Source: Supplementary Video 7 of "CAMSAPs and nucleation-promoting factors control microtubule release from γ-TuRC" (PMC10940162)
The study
The authors rebuild microtubule nucleation in vitro from purified proteins and ask how the γ-tubulin ring complex (γ-TuRC), the main microtubule-nucleating factor, and CAMSAPs, proteins that recognise free microtubule minus ends, affect each other.

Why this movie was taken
Most assays used complexes purified through the subunit GCP3, which include incomplete rings. Here the complexes were purified from human HEK293T knock-in cells through tagged GCP6, so that they contain the GCP6 part of the ring. There are no cells in the field. Complexes are held on the coverslip by an anti-GFP nanobody. Yellow: GCP6-GFP (γ-tubulin complexes). Cyan: rhodamine-tubulin (microtubules; about 2% of 25 µM tubulin labelled). Magenta: CAMSAP3 labelled with Alexa Fluor 647 (5 nM). Buffer with 80 mM KCl, 30 °C. Single merged TIRF view, one frame every 3 s for 10 min, clock in the frames. Scale bar 2 µm. The white arrow and wording were added by the authors.

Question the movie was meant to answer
With CAMSAP3 in solution, what happens over time at the microtubule end located at a GCP6-containing complex?

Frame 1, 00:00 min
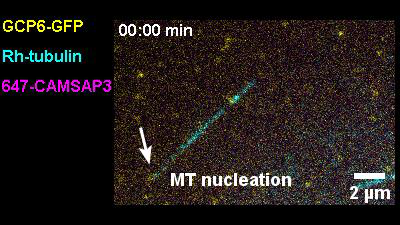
Each γ-TuRC is a ring of γ-tubulins held by GCP proteins, and it serves as a template on which αβ-tubulin assembles. The ring normally stays on as a cap at the microtubule's minus end while the plus end, facing away, grows and shrinks. CAMSAP3 recognises exposed minus ends, where tubulin is not covered by a cap, and in other work it decorates and stabilises the lattice as such an end slowly grows. A tightly capped end should therefore offer it little to bind. The experiment asks whether a GCP6-containing complex keeps its end closed to CAMSAP3 or whether CAMSAP3 gains access and the two separate.

Nucleation has already happened here: a microtubule roughly 9 µm long extends from the arrowed site, where a GCP6 spot, modest but well above the background, marks the complex. That end is presumably the minus end, and the far tip the plus end, though growth must confirm this polarity. A brighter GCP6 spot lies along the shaft, probably a surface-bound complex that the polymer happens to cross. Many other GCP6 spots carry no visible microtubule, so most complexes are not visibly nucleating at this moment. No clear CAMSAP3 accumulation is visible at the arrowed end, consistent with a minus end that is still capped, although weak binding could be lost in the noise.

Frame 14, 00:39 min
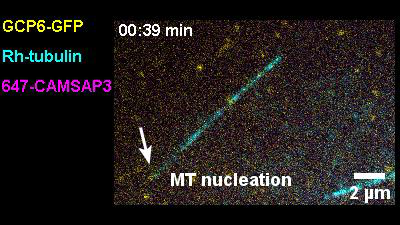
The microtubule is elongating only at the tip away from the arrowed complex, which confirms the polarity. That tip advances about 2.3 µm in 39 s (roughly 3.5 µm/min), taking the polymer to about 11.5 µm, with no shrinkage evident. Such speed suits a plus end, where GTP-tubulin adds faster than it is lost. A second microtubule elongates into the field at a similar rate, so its leading end is probably also a plus end.

The arrowed end stays in place and its GCP6 signal stays with it, at steady strength. Co-localisation cannot prove that the ring still grips the lattice, but a minus end that neither grows nor shrinks and gathers no clear CAMSAP3 fits a retained cap.

The GCP6 spot along the shaft keeps its position as the polymer grows, supporting a surface-bound complex. Another GCP6 spot brightens at the tip from 00:03 and stays put as the tip grows past it, dimming only at the end of this interval. It is probably a second surface-held complex, newly landed or fluctuating, and it does not visibly stop growth.

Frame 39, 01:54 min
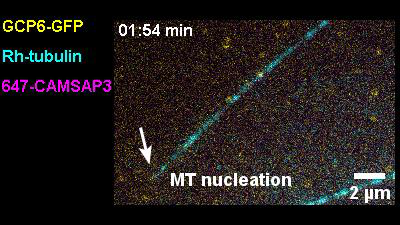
The microtubule keeps adding tubulin at its plus end, while its arrowed minus end neither grows nor shrinks. The plus end advances at about 3.5 µm/min and crosses the field edge at about 01:48, so its later growth or any catastrophe will be hidden; nearly 15 µm of polymer now extends from the nucleation site. The second microtubule also grows out of view.

The arrowed end stays fixed without a sustained CAMSAP3 signal, and GCP6 remains there at undiminished strength, as expected if the complex still caps and anchors it. About 1 µm along the shaft from this end, a labelled tubulin speckle appears abruptly at 01:12 and remains. Since the end itself has not moved, this is probably labelled tubulin joining or sticking to existing lattice rather than minus-end growth.

The GCP6 spot midway along the shaft loses about half its signal in one step at 01:45, probably because a GFP bleached or one of several complexes left. It gathers no CAMSAP3 above the level seen at tubulin-rich parts of the shaft without GCP6. The GCP6 spot farther toward the plus end persists with a fluctuating signal, as expected for a complex held on the glass.

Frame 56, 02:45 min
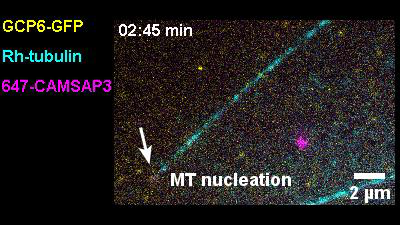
The GCP6-nucleated microtubule persists with its minus end still closed or nearly so. Over these 51 s the arrowed end neither grows nor retreats measurably, GCP6 stays at it, and it recruits no sustained CAMSAP3. This fits a γ-TuRC that still blocks tubulin exchange there and denies CAMSAP3 most of its binding sites. A faint CAMSAP3 signal rises above background at the very end at 02:42 and 02:45; it may be the first molecules arriving, but two weak frames do not establish binding. The plus ends are out of view, so only the continuous shaft shows that neither microtubule has shrunk back through the field.

A bright CAMSAP3 spot appears at 02:45, several micrometres from either microtubule and without a clear GCP6 spot beneath it. It is probably a cluster or aggregate touching the glass rather than minus-end recognition. It shows that concentrated CAMSAP3 is detectable here, although a few molecules at the arrowed end could still be missed.

The two GCP6 complexes that the shaft crosses gather no CAMSAP3 above the level of the shaft, so a complex lying beside intact lattice does not attract it.

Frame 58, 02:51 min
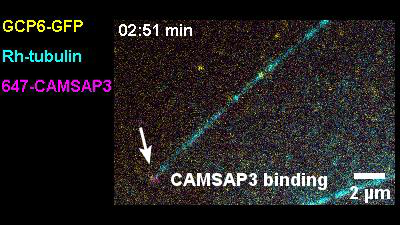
CAMSAP3 now appears to be gaining access to the minus end while the microtubule is still anchored there. A small CAMSAP3 signal sits at the arrowed site at 02:48 and again at 02:51, where the authors mark binding. It is clearly stronger than the faint signal at 02:42–02:45, so binding probably began then, although a few weak frames do not yet establish stable binding.

The end has neither moved away from the site nor visibly grown, and GCP6 is still there at its earlier strength, so CAMSAP3 binds before any release and before the complex leaves. Probably some protofilament ends are imperfectly covered by the γ-TuRC, giving CAMSAP3 a foothold between neighbouring tubulins. In other work, microtubule ends capped by frog γ-TuRC are misaligned with the ring and have gaps between protofilaments, and the related CAMSAP2 binds at such capped ends (PMC11099078). Alternatively, the ring has already loosened while staying on the glass beside the end; GCP6 position alone cannot separate the two.

The bright CAMSAP3 spot away from the microtubules is gone by 02:48, so it was a brief visitor, probably an aggregate. The GCP6 complexes under the shaft stay in place without comparable CAMSAP3 build-up.

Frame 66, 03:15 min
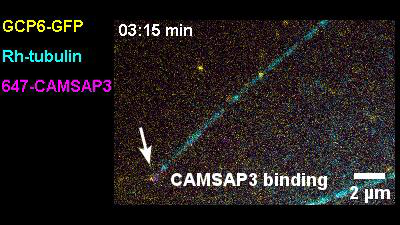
CAMSAP3 now holds on to the minus end while the microtubule stays anchored. Its signal is present at the arrowed site in every frame through 03:12 and is weaker but still visible at 03:15, so access has lasted about 30 s. By contrast, a CAMSAP3 spot away from the microtubules at 02:54 is gone by 03:00. This strengthens the tentative binding I described at 02:51.

The CAMSAP3 stays a small spot and does not lengthen into a stretch along the lattice, as it does in other work when a free minus end grows. Bright tubulin speckles near the end and farther along the shaft also keep their positions, so the lattice has not slid away from the complex. GCP6 remains at the same site, undiminished, so CAMSAP3 and the complex share this end. Binding without release therefore remains the best reading, probably with CAMSAP3 wedged at an incompletely covered interface between γ-TuRC and microtubule. A ring that has already let go but still sits beside an end that has not yet measurably grown is still possible.

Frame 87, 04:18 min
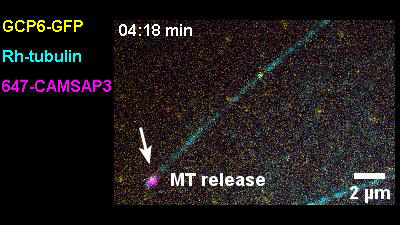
CAMSAP3 has built up at the minus end and the γ-TuRC now loses its hold on the microtubule, where the authors mark release. The CAMSAP3 signal stays small until 03:24, strengthens from about 03:30 and is a bright compact spot by 04:06. More molecules are therefore probably binding as their sites become exposed, rather than a few just persisting. Until then the spot hardly moves, so accumulation precedes visible release, which comes roughly 90 s after first binding.

From about 04:06 to 04:18 the spot stretches about 0.2 µm beyond the site, away from the shaft, and tubulin signal extends with it. The minus end is probably adding tubulin past the complex, with CAMSAP3 covering the new lattice. Tubulin speckles along the shaft do not shift, which argues against the whole polymer sliding. GCP6 stays at the original site while the end passes it, so the complex appears to remain on the glass and the microtubule end is what leaves. CAMSAP3 may have destabilised the γ-TuRC–microtubule interface, or stabilised an end that detached spontaneously; the order of events does not separate these.

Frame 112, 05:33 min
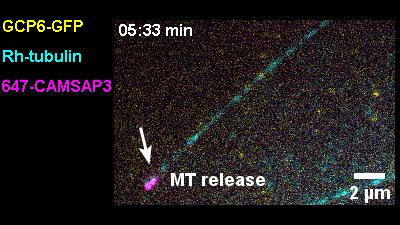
The released minus end is growing slowly, with CAMSAP3 coating the tubulin it adds. After a small further step to 04:21 it nearly pauses until about 05:00, then advances again at about 0.2 µm/min, more than ten times slower than the plus end earlier. The compact CAMSAP3 spot becomes a short stretch, close to 1 µm long including optical blur, that extends away from the shaft and has gained about 0.25 µm in 75 s. Slow elongation fits a free minus end, and in other work CAMSAP3 remains on the lattice formed there after the end has moved on (PMC9998277).

Tubulin speckles along the shaft keep their positions, so the polymer is not sliding. The GCP6 spot at the nucleation site also stays where it was, now at the inner part of the CAMSAP3 stretch rather than at the microtubule's end. The γ-TuRC, or at least the part carrying GCP6, has therefore been left on the glass while the minus end grows past it.

The mid-shaft GCP6 signal that halved at 01:45 falls to background at about 04:45 with the shaft intact, so that complex was not holding the microtubule together. The continuous shaft shows no depolymerisation through the field.

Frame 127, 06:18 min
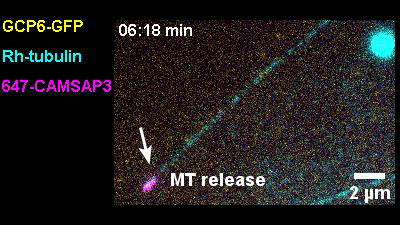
The CAMSAP3-bound minus end stays stable, and any further growth is very slow. The CAMSAP3 stretch remains about 1 µm long, and its outer edge advances by at most 0.1–0.2 µm in 45 s, in line with the earlier 0.2 µm/min but near the resolution limit. Tubulin signal overlaps it, most clearly in the inner part at 05:48 and 05:54, supporting CAMSAP3 on lattice rather than an aggregate beside the end. The stretch persists without spreading down the older shaft, as expected if CAMSAP3 binds at the minus end and is left on the lattice formed there. The end does not retreat, so release has not led to depolymerisation, probably because CAMSAP3 protects it.

GCP6 persists at the original nucleation site, behind the advancing end. The other complex still visible under the shaft, toward the plus end, also keeps its place without comparable CAMSAP3. GCP6 spots away from the microtubules flicker from frame to frame but mostly stay, so a dim frame does not mean that a complex has left. The large tubulin body at 06:18 is probably an aggregate drifting into the thin illuminated layer, unrelated to the release.

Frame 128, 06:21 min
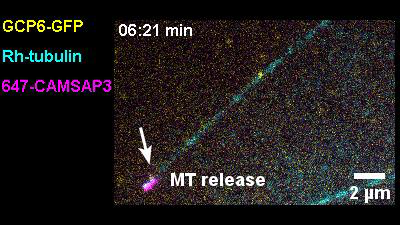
The released minus end does not visibly change in these 3 s, and none would be expected: at about 0.2 µm/min it would add only about 10 nm of tubulin, far below what the microscope resolves. CAMSAP3 still covers the same stretch of about 1 µm, and the shaft stays continuous, so the end remains protected from depolymerisation. GCP6 is still at the original nucleation site, near the inner end of the stretch, as it has been since release.

The large tubulin body is gone by 06:21, so it passed through the thin illuminated layer without sticking. The CAMSAP3-bound end and the shaft are undisturbed by it. The GCP6 complex under the shaft toward the plus end shows clearly again at its usual place without CAMSAP3 build-up, further evidence that it is held on the surface and that CAMSAP3 accumulation is specific to the minus end.

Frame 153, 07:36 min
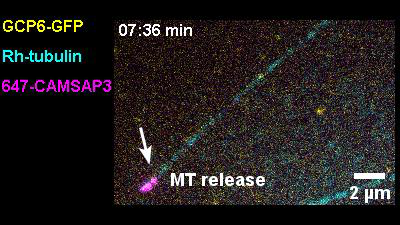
The released minus end is still adding tubulin slowly, and CAMSAP3 stays on the new lattice. The outer edge of the CAMSAP3 stretch advances about 0.2 µm away from the shaft in 75 s, close to the resolution limit but in line with the earlier 0.2 µm/min. Its inner edge and a tubulin-rich patch on the shaft hold position, so the polymer is growing rather than sliding. CAMSAP3 does not spread onto the older shaft, as expected if it joins at the growing minus end and then remains in place. The end never retreats, which supports protection from depolymerisation.

GCP6 keeps its place at the original site, now about 1 µm behind the tip of the minus end, so the complex and the end are clearly parting. Away from the microtubules, a GCP6 spot that has come and go at one place since about 03:55 is clear again from 06:45 and bright at 07:36. It is probably one bound complex with a fluctuating signal. It shows neither a microtubule nor CAMSAP3 build-up, so GCP6 alone does not visibly recruit CAMSAP3.

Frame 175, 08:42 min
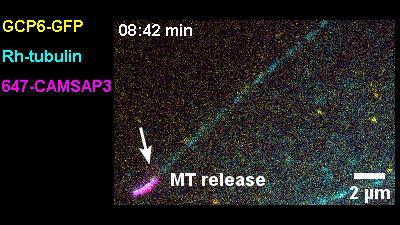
The released minus end keeps adding tubulin, faster than before, and CAMSAP3 coats the newly formed lattice. The outer edge of the CAMSAP3 stretch advances a little over 0.5 µm in 66 s, most of it after about 08:00 at roughly 0.6 µm/min, and the stretch reaches about 2 µm including blur. That gain is clearer than the earlier ones, so the 0.2 µm/min I gave does not hold throughout, yet growth remains several times slower than at the plus end. The inner edge of the stretch stays put, which again argues against sliding and suggests that CAMSAP3 laid down earlier remains bound.

The new segment lies at a slight angle to the shaft, with the bend close to the GCP6 complex at the original site. It keeps the same line from frame to frame as it lengthens, so it is probably held close to the glass rather than swinging freely.

GCP6 at that site is now well separated from the growing tip, about 1.6 µm behind it, which shows that the complex has stayed on the surface. Away from the microtubules, GCP6 spots fade and return at the same places, so these are probably bound complexes with fluctuating signal. None builds up CAMSAP3 or a visible microtubule.

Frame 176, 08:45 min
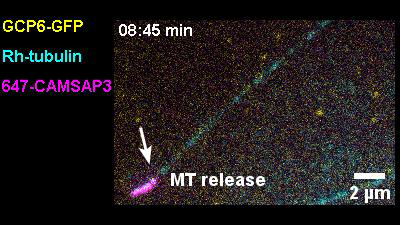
The released minus end does not measurably change in these 3 s. Even at the recent rate of about 0.6 µm/min it would add only some 30 nm of tubulin, less than the microscope resolves. CAMSAP3 still covers a stretch of nearly 2 µm, almost all of it beyond the old nucleation site, and the shaft remains continuous, so the end is still protected from depolymerisation. The slightly different outline of the segment is no larger than the noise. The mixed signal at the inner end of the stretch coincides with the GCP6 spot that has marked the nucleation site all along, so it is best read as the complex still on the glass beside CAMSAP3-decorated lattice.

Away from the microtubule, diffuse tubulin patches weaken, probably because soluble or aggregated tubulin is moving out of the thin illuminated layer. The neighbouring GCP6 complexes keep their positions without gathering CAMSAP3, as expected for surface-held complexes with no exposed microtubule minus end.

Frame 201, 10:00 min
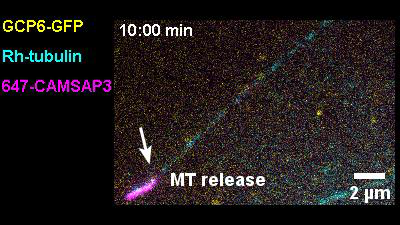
The released minus end keeps elongating to the end of the movie, with CAMSAP3 remaining on the lattice it forms. The outer edge of the CAMSAP3 stretch advances by about 0.4 µm in 75 s (roughly 0.35 µm/min), slower than the spurt after 08:00 but still faster than in the first minutes after release. Its inner edge holds position, so the stretch reaches about 2.3 µm including blur. CAMSAP3 laid down minutes ago therefore still marks the boundary with the older shaft, and the end never retreats.

Surface-held GCP6 complexes nearby fade and return at the same places without comparable CAMSAP3, again tying its accumulation to the exposed minus end.

The order here was a closed minus end, CAMSAP3 binding at about 02:48, accumulation, then release and decorated growth from about 04:10. GCP6 stays at the nucleation site from the first frame to the last, while the minus end finishes about 2 µm beyond it. The end has therefore separated from the complex, which stays on the glass and nucleates no second microtubule in the time shown. That fits CAMSAP3 weakening the γ-TuRC–microtubule contact, although one event cannot exclude spontaneous release followed by stabilisation.

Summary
A γ-TuRC is a template for αβ-tubulin and then caps the microtubule's minus end, while CAMSAP3 recognises minus-end lattice that is exposed. At 00:00 a microtubule already extends from the arrowed GCP6 complex. Its plus end grows at about 3.5 µm/min until it leaves the field at about 01:48, while the minus end stays fixed and gathers no sustained CAMSAP3, as expected if it is capped.

CAMSAP3 appears at the minus end at about 02:42–02:51, stays weak until about 03:24, and builds into a bright compact spot by 04:06 with hardly any movement. From 04:06 to 04:21 the end extends about 0.3 µm past the complex, away from the shaft, while the shaft does not slide. After a near pause to 05:00 it grows at about 0.2 µm/min, speeds up to about 0.6 µm/min after 08:00, and ends at about 0.35 µm/min. CAMSAP3 stays on the new lattice, which is about 2.3 µm long including blur at 10:00. The end never visibly retreats, consistent with protection by CAMSAP3.

GCP6 remains at the nucleation site from the first frame to the last. The microtubule end therefore leaves the complex, and the complex stays on the glass.

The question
At this end, CAMSAP3 binds first, accumulates, and then the minus end is released and elongates slowly as a CAMSAP3-decorated stretch, leaving GCP6 behind. The movie answers the order of events clearly: no sustained binding before 02:42, binding at 02:51, accumulation by 04:06, extension by 04:18, and clear decorated growth at 05:33, 07:36 and 10:00.

It answers the mechanism only partly. The order fits CAMSAP3 weakening the γ-TuRC–microtubule contact. In other work γ-TuRC stays on a nucleated microtubule for tens of minutes (PMC9930161), and capped ends have protofilament gaps and bind CAMSAP2 (PMC11099078). However, one event without a CAMSAP3-free comparison cannot exclude spontaneous loosening followed by binding. Binding is also not enough by itself: in another movie of this study, with GCP3-tagged complexes, CAMSAP3 sits at an anchored end for minutes without minus-end growth. GCP6 reports one subunit, so the movie does not show whether the ring left behind is intact.

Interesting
First, minus-end growth is uneven: a quick first step, a near pause, slow growth, then a spurt after about 08:00. The end may overcome a leftover obstruction, or CAMSAP3 density at the tip may change. Confidence is moderate, because early gains were near the resolution limit. Kymographs of many ends, with CAMSAP3 intensity measured, would test it.

Second, CAMSAP3 remains weak from 02:48 to about 03:24, then rises over some 40 s before visible extension. This could mean cooperative binding or stepwise opening of the cap. Confidence is low to moderate in one noisy trace. Intensity traces at several CAMSAP3 concentrations could separate the two.

Third, the complex left behind keeps its GCP6 but nucleates nothing more here, whereas in another movie of the study a GCP3-tagged complex nucleates a second microtubule after release. The new segment also bends slightly close to the complex and keeps its line as it grows, so the complex may still touch the lattice and be blocked from reuse. This is a guess from one event. Longer recordings, comparing complexes with and without lattice still lying over them, would test it.

